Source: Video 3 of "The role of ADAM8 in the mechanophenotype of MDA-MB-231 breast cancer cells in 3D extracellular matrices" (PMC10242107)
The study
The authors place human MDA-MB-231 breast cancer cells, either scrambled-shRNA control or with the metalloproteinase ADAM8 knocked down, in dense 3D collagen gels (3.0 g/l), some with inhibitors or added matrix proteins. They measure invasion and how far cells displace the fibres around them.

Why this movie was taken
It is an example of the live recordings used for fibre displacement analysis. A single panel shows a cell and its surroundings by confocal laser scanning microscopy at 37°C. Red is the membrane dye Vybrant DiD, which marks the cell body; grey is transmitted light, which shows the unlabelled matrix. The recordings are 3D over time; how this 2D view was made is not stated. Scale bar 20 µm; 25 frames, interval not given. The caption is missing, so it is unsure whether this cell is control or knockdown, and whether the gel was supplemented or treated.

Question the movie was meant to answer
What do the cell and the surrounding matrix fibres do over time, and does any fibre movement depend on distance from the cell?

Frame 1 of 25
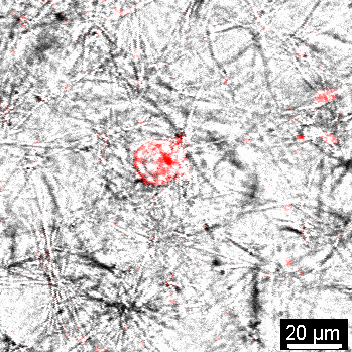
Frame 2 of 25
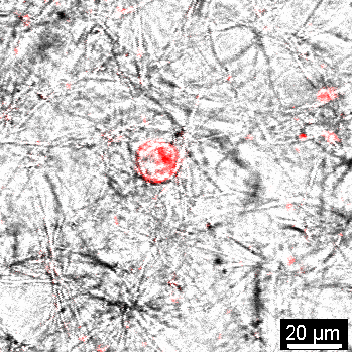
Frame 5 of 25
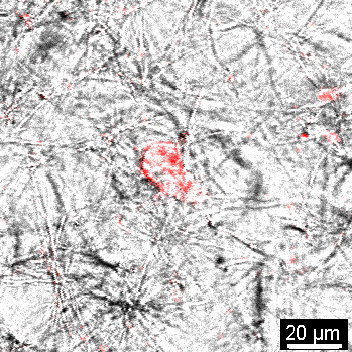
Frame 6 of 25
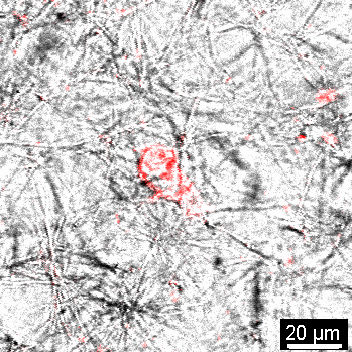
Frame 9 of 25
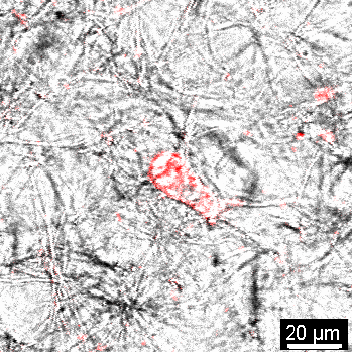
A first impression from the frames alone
Displacement fades with distance much more slowly than a simple elastic medium predicts, and mainly along the axis. From the notes' drift-corrected measurements: about 2.6 µm at 10-20 µm behind and still about 1.8 µm at 25-40 µm, with a similar slow fall ahead, but 1 µm or less beside the cell. Established: a force dipole in a linear elastic 3D solid should decay roughly as the inverse square of distance far away, whereas fibrous networks can carry tension farther by aligning and stiffening. Inference: a few fibre paths may carry most of the load. The near-cell range is not true far field, and a single drift correction could distort the comparison.

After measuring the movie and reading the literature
Cell pulls matrix along its axis; reach unproven
One breast cancer cell pulled the collagen inward at its front and back more than at its sides, but this single flat view cannot show that the pull reaches farther than it would in an ordinary elastic gel.

The tests that would decide the slow-decay claim (a 3D field, remote beads, a relaxed state, more cells) cannot be run here. What follows rests on one cell.

It starts round, extends toward the lower right and ends elongated. The supplement identifies it as a control cell in collagen with fibronectin, filmed for 120 minutes.

The matrix does respond along its axis. Fibres on the left move right relative to those on the right by about 2.2 µm, which stage drift, moving everything together, cannot cause. Beside the cell the displacement is about 0.5-0.6 µm. The directional half of the observation holds, at both poles of this cell. Of three other movies, one pole in SV4 exceeds 0.5 µm, with a steeper fall; SV1 and SV2 show little.

The slow fade is uncertain. Measured from the late outline, the pull behind falls from 2.05 µm at 12-20 µm to 0.79 at 28-40, steeper than the reader's 2.6 to 1.8. Measured from all positions the cell occupied, it is irregular and shallow. Image jitter reaches 2.35 µm, and different border references put the 30-40 µm value behind anywhere from 0.37 to 1.23 µm.

The mechanical argument uses the wrong yardstick. Inverse-square decay is the limit far from both poles. Most points here lie within about one pole separation, where each pole acts almost as a single force, decaying as 1/r in a linear elastic solid (established). With free drift, 1/r and a slower law fit about equally and both beat 1/r². With sources fixed at the 1/r positions the preferred exponent is 1.0 (0.8-1.1), but with sources refitted, cross-validation favoured the slower law in six of six settings. A linear-elastic synthetic tracked the same way gives 1.97, 0.96, 0.57 and 0.27 µm behind the cell, against 2.05, 1.04, 0.79 and 0.56 measured.

So an excess remains beyond 28 µm. It also appears at the sides, and axial fibre alignment does not increase, so it does not point to a few loaded fibre paths. Background gel motion also helps the fit. Cause and mechanism are untested.

The paper plots displacement rate against distance for all directions together, with a plateau beyond 20 µm, but no directional analysis. Pole-dominated displacement around elongated MDA-MB-231 cells is already published, as is long-range transmission in stiffening collagen. The established part is known; the slow reach is unproven.

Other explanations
1) Fibre-network long-range transmission (stiffening, alignment). For: known in collagen; n=0.5 favoured in cross-validation 6 of 6; excess beyond 28 µm. Against: excess not confined to the axis; fibre alignment along the axis does not rise (behind 0.122 to 0.088, ahead 0.121 to 0.112; no positive control was run for this measure); no 3D field. About 30% as a needed ingredient. 2) Pure drift artefact. Against: the left-right difference cannot come from any single translation. Under 5% for the convergence, but drift limits all far values. 3) Background gel strain, rotation or another cell. For: rotation or affine terms improve the fit (n=1 rms 0.667 to 0.632 to 0.589); upper-right arrows do not point at the cell. Against: affine terms can absorb true long-range pull. About 60% as a contributor. 4) Focus or z motion mimicking in-plane motion. For: low patch correlation at the left (0.65), single 2D view. Cannot be excluded; about 15%.

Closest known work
Nearest: PMC3316584 (opened): invasive MDA-MB-231 in collagen make highly anisotropic displacement fields, large at the poles and small near the cell centre; 3D beads and cytochalasin relaxation; no decay exponent in passages read. Left as new: nothing established, only an untested far excess in one cell. PMC4909212 (opened): elongated MDA-MB-231 in collagen give stronger, dipole-patterned contraction, decaying monotonically at large distance. PMC7192581 (opened): simulated collagen around contracting spheroids falls as r^-2 at low pressure and approaches r^-0.2 near the surface at high pressure; same mechanism, spherical geometry. PMC5331102 (opened): fibre-network model with displacement above 1 µm more than three cell diameters out. PMC9280074 (abstract in search only): force transmission in disordered networks.

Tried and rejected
Eight drift references (far values change two- to threefold); three cell outlines and two axes (apparent decay changes from steep to flat); free and balanced force pairs, three Poisson ratios, six exponents (with cross-validation nu 0.49 prefers n=1, nu 0.1 prefers n=0.5, nu 0.3 is a tie); rotation and affine backgrounds and dropping the upper-right quadrant (n=0.5 has the lowest rms and cross-validation error in all six settings); fibre alignment, no increase; synthetic controls at n=1 and n=2, recovered. A first larger fit printed nothing and is not used. Limits: point forces, the bootstrap fixed sources at positions fitted for n=1 and so favours n=1, and the model is 3D while the data are one 2D view.

